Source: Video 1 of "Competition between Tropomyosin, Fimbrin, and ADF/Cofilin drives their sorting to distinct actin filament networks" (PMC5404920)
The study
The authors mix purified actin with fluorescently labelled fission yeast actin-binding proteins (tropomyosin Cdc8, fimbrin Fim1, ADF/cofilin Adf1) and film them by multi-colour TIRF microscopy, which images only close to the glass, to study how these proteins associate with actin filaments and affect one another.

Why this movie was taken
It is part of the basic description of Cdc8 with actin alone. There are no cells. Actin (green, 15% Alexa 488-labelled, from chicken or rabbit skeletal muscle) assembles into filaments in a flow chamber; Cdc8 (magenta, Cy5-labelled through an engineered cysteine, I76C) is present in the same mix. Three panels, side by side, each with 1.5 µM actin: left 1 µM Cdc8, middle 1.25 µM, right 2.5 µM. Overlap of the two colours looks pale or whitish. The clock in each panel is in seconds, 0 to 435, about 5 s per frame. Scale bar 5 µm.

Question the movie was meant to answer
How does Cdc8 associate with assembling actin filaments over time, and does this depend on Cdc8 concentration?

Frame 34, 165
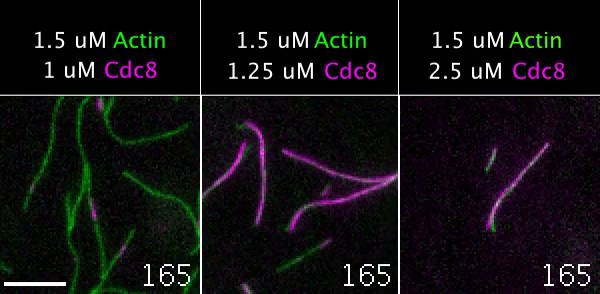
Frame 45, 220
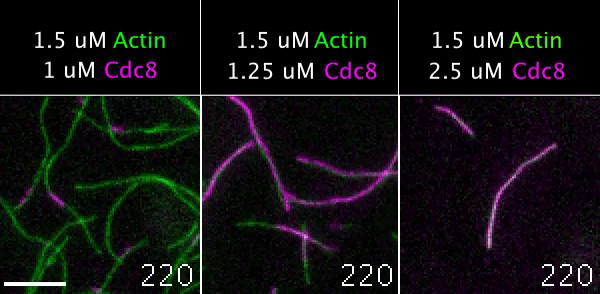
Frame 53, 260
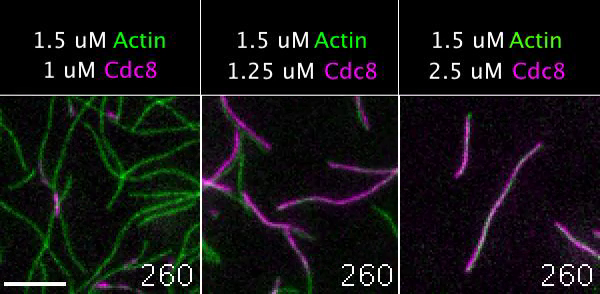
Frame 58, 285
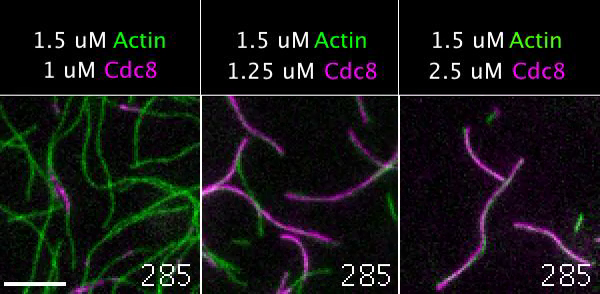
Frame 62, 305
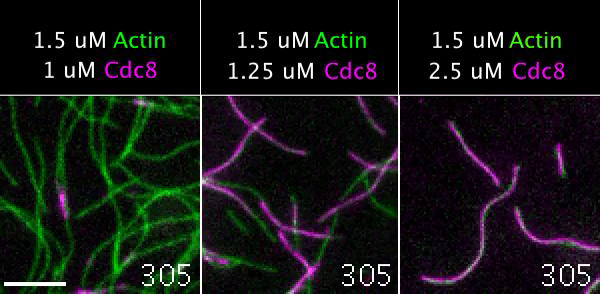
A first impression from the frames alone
Cdc8 coat edge may stall at an end-to-end actin join. Frames: a bare filament about 2-2.5 µm long meets one end of the late filament at 175-185, and the late filament becomes longer by about that much. Two Cdc8 patches then merge, but about 3 µm stays bare at that same end at 220. The sharp coat edge still does not gain on the tip at 295-310, when the bare stretch is about 4 µm. Inference: the bare length is close to the annealed piece plus some growth, so the edge may sit at the join. A lattice discontinuity, twist mismatch or different nucleotide age at a join could stop end-to-end Cdc8 addition. The alternative is that this is simply the fast barbed end, outgrowing the coat.

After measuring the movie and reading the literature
Coat edge paused, but the join had failed
Two actin filaments met end to end in a single video frame and were apart again in the next, so the long bare tip came from new growth, and the later pause of the tropomyosin coat edge, which is real but unexplained, was not at a lasting join.

Purified actin grows into filaments while fission yeast tropomyosin Cdc8 lands as patches and spreads into a coat. The first reader saw a bare filament join the end of a late filament and suggested that the coat edge later stopped at the join, where the actin lattice might be discontinuous. No movie here can test that directly, because no join is marked. What can be tested is whether this join lasted, and it did not.

The meeting is real. At 180 s the filaments are 6.7 and 2.7 µm long; at 185 s one continuous line measures 9.35 µm. But 12 of 12 frames from 190 to 245 s fit the late filament's own earlier growth better than growth plus the added piece: the mean difference is -0.18 µm without a join and -2.92 µm with one. A separate bare filament appears across it at the same time, and all 7 of its measured lengths match the growth expected for the bare piece within about 0.25 µm. That it is the same piece is inferred, since it moved between two frames.

The bare stretch was therefore ordinary tip growth. At 220 s, when the first reader placed the edge at the join, the edge was about 1 µm short of that place and moving. From 195 to 250 s it advanced at about 47 nm/s, close to the tip's 53 nm/s, which kept the bare length near 3 µm.

The edge does pause later. Most readings from 250 to 365 s are 6.8-7.3 µm from the opposite tip, with some at 7.4-8.0 and two tracing failures, and 7.7-8.0 µm at 370-390 s. The pause is seen; its cause is untested. The likeliest account is ordinary stop-and-start spreading near the binding threshold. The paper describes 'frequent stops and starts', gives an apparent Kd of 1.35 µM, and plots a 1.25 µM kymograph with an edge that falls behind the barbed end and flattens. The crossing filament's coat also advances in steps.

Some results do not help this reading. Video 2 shows an edge lagging its growing end (31 to 69 px while the bare part goes 34 to 66 px) but no comparable pause; one control filament in the same chamber could be followed for only 25 s. In this chamber actin area grows faster than coated area, so falling free Cdc8 may contribute. And the pause lies within about 0.3-0.8 µm of the contact place, which one filament cannot separate from chance.

The nearest paper opened beyond the source, on muscle tropomyosin edges, does not report a join test in the passages read. The lagging, pausing edge is already in the source paper; nothing secure is left as new.

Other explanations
1. Edge stalls at the 185 s join (first reader): about 3%. For: the pause at 6.8-7.3 µm is only about 0.3-0.8 µm beyond the tip's place at contact (6.2-6.7 µm). Against: 12 of 12 frames show no added length; at 220 s the edge (5.40 µm) was still about 1 µm short of that place and moving.
2. Failed contact left a local flaw where the edge paused: about 7%. For: positional closeness. Against: nothing marks the site; edge lies slightly past it. Not testable here.
3. Chamber-wide loss of free Cdc8: may contribute, about 10% as main cause. Against: area above threshold in red rises from 0.074 (245 s) to 0.167 (395 s), and by eye other filaments gain coat. But actin area rises faster (0.062 to 0.198), so falling free Cdc8 is not excluded; free Cdc8 was not measured.
4. Contact with a second filament near the edge from about 255 s: about 5%. Against: edge held while the two were apart at 295-305 s.
5. Artefact (focus, bleaching, splice): about 1%.

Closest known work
PMC5404920 (source; opened by passages and figures): nearest. Same protein and concentration, same lagging and pausing edge; nothing on joins or on this contact.
PMC6287813 (opened by passages): skeletal Tpm1.1 edges tracked on preassembled filaments; gaps of 1-6 actins where out-of-register strands meet. Different tropomyosin; no join test in the passages.
PMC11506546 (opened with one word search, no match): isoform clusters.
PMC4714992 (abstract only): model of tropomyosin diffusion and gap-free assembly.
Left as new: nothing secure; only the closeness of one pause to one failed contact.

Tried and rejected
- Other pairing of the four arms at the 190-220 s crossing: rejected because the filaments separate at 285 s in the pairing used and the Cdc8 patch spacing is kept (by eye).
- Coat end as a broken free end at 345 s: reconnects in neighbouring frames.
- First coat-edge rule failed at crossings; the second still fails at 285 and 310 s.
- Same-chamber control filament: usable at 280-305 s only; no verdict.
- Video 2 traces at frames 54 and 57 gave 12 and 44 px and total length shrank, so they were set aside as tracing failures; frames 16 and 24 are also low.
- My first report called the 1 µM panel a case of stretches that barely extend. Only one bright stretch was followed; it went from about 1.8 µm (185-245 s) to about 2.5-3.5 µm (275-435 s), at another concentration. It is slow growth, not a stall, and is no longer used as evidence.

